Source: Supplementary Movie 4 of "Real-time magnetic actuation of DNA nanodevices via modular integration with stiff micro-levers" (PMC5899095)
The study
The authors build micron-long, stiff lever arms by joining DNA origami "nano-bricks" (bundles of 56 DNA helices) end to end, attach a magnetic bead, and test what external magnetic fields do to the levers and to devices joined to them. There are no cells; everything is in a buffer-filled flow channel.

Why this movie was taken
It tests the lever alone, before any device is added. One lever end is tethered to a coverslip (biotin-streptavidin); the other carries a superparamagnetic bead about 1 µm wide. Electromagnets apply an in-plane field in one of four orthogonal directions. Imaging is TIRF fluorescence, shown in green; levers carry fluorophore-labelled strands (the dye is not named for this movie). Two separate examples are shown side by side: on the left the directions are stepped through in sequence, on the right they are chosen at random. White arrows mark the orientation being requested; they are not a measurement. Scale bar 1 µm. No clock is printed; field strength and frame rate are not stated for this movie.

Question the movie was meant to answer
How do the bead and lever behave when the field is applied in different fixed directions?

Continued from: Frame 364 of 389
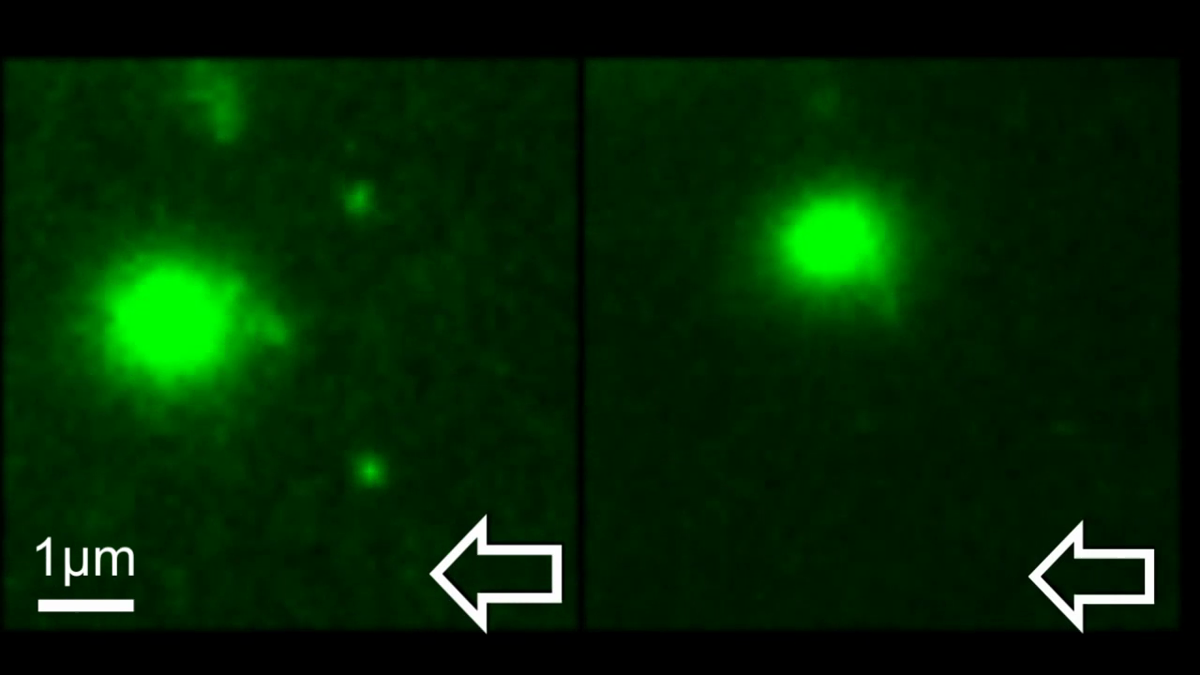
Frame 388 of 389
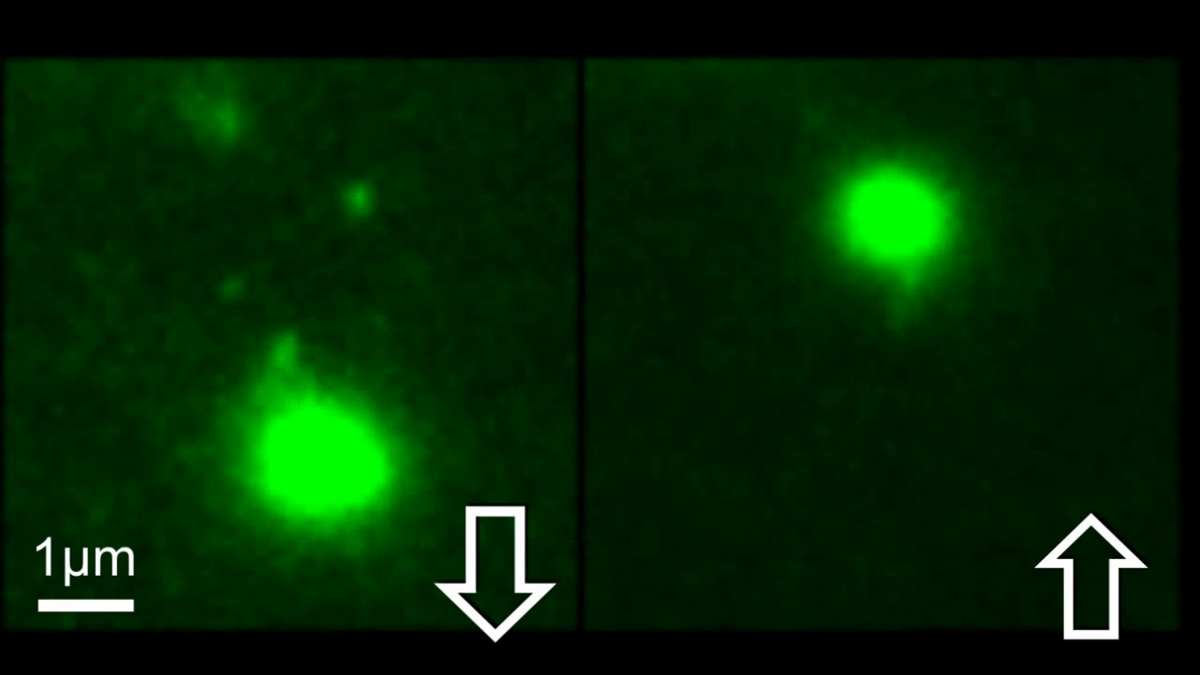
The field completes the random-order lever's seventh full reversal, again counterclockwise, then drives both levers through a last quarter turn. The random-order lever closes its remaining 50–60° within four frames and holds to within about 10° of its request. It then swings clockwise by roughly 35–40° with no arrow drawn and another 50° or so, ending within a few degrees of the new direction.

The sequential lever drifts to about 11° past its request, turns more than 50° in four frames, slows, and finally passes the next direction by 10–15°. That overshoot is uncertain because the bead's glare merges with a stuck spot. Its bead dims mid-swing without clear arm shortening, then recovers, which still fits a small rise in the TIRF layer.

Through to the end, both anchors hold and neither arm visibly buckles, so each field direction selects a repeatable angle in either order. Because the bead always ends on the arrow side, this movie alone cannot separate torque from gradient pulling; beaded levers sharing one field could, since a gradient should draw their beads the same way.

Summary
Each DNA lever works as a stiff arm: biotin-streptavidin holds one end to the glass as a swivel, and the field acts on the magnetic bead at the other. Rate of motion can only be given per frame, because neither clock nor frame rate is available, and roughly one frame in four repeats the one before.

The sequential lever began turning within the first frames. It had held all four directions by about frame 71, completed four counterclockwise cycles by about frame 332, and was on part of a fifth at frame 388. The random-order lever made quarter turns both ways and seven full reversals. Swings mostly took a few to ten frames, separated by holds usually within 5–15° of the request. Some slowed near alignment, as expected when drag opposes a weakening restoring torque.

Both anchors stayed put, and each bead mostly kept about 1.0–1.3 µm from its anchor, so neither arm visibly buckled. Levers usually left as the old arrow vanished, and the new arrow came on at about mid-turn, so the labels probably lag the field or were drawn from the motion.

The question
The levers swing around their anchors, align with whichever of the four directions is requested, hold there and move on when it changes. The movie shows this clearly in two recordings. Stuck material lies in much the same pattern around both anchors, so they may be one lever filmed twice. For the sequential lever, frames 193, 226 and 388 show alignment and frame 207 a swing nearly completed. For the random-order lever, frames 193, 226, 282 and 388 show requests met in varied order, so the response does not depend on simple rotation through neighbouring directions. That order is itself a seven-step list, run twice and begun a third time.

It only partly answers how. The bead always ends on the arrow side, so this movie alone cannot separate magnetic torque from gradient pulling. Companion Movie 3 favours torque: two beaded levers in one rotating field point in nearly opposite directions, about 170° apart on average for over six turns, whereas a gradient should draw both beads the same way. No marked field-off period shows free thermal motion here, and bead glare hides most of each arm; Movie 1 shows a lever without a bead swivelling thermally.

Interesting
Opposite requests flip the random-order lever, although a bead with only a preferred axis should ignore field reversal. This suggests a lasting moment or a field rotating through intermediate directions. Other commercial beads carry a weak body-fixed moment and, as pairs, flip in either sense when a weak field reverses [PMC13626079]. Here all seven flips ran counterclockwise, but they are three kinds of request repeated two or three times, so they are not seven independent trials. The flips are certain; a fixed angular bias, in the moment or in the switching, is moderately likely. Test by measuring the field during switching, reversing the untested pair, and repeating on many levers.

The exposed arm usually lies 10–20° clockwise of its bead centre, even at rest or turning clockwise (frames 193, 244, 282), though it was nearly in line around frames 88–100. Off-centre attachment is likely, with some joint flexibility possible. Test with dimmer beads and separately coloured levers.

Beads sometimes dim as the projected arm shortens, then both recover (frames 67, 115, 342–343, 361). The tip and nearby spots stay bright, so the lever probably tilts out of the TIRF layer, and the anchor may not confine it to a plane; confidence is moderate. Test by varying TIRF depth or tracking bead height.

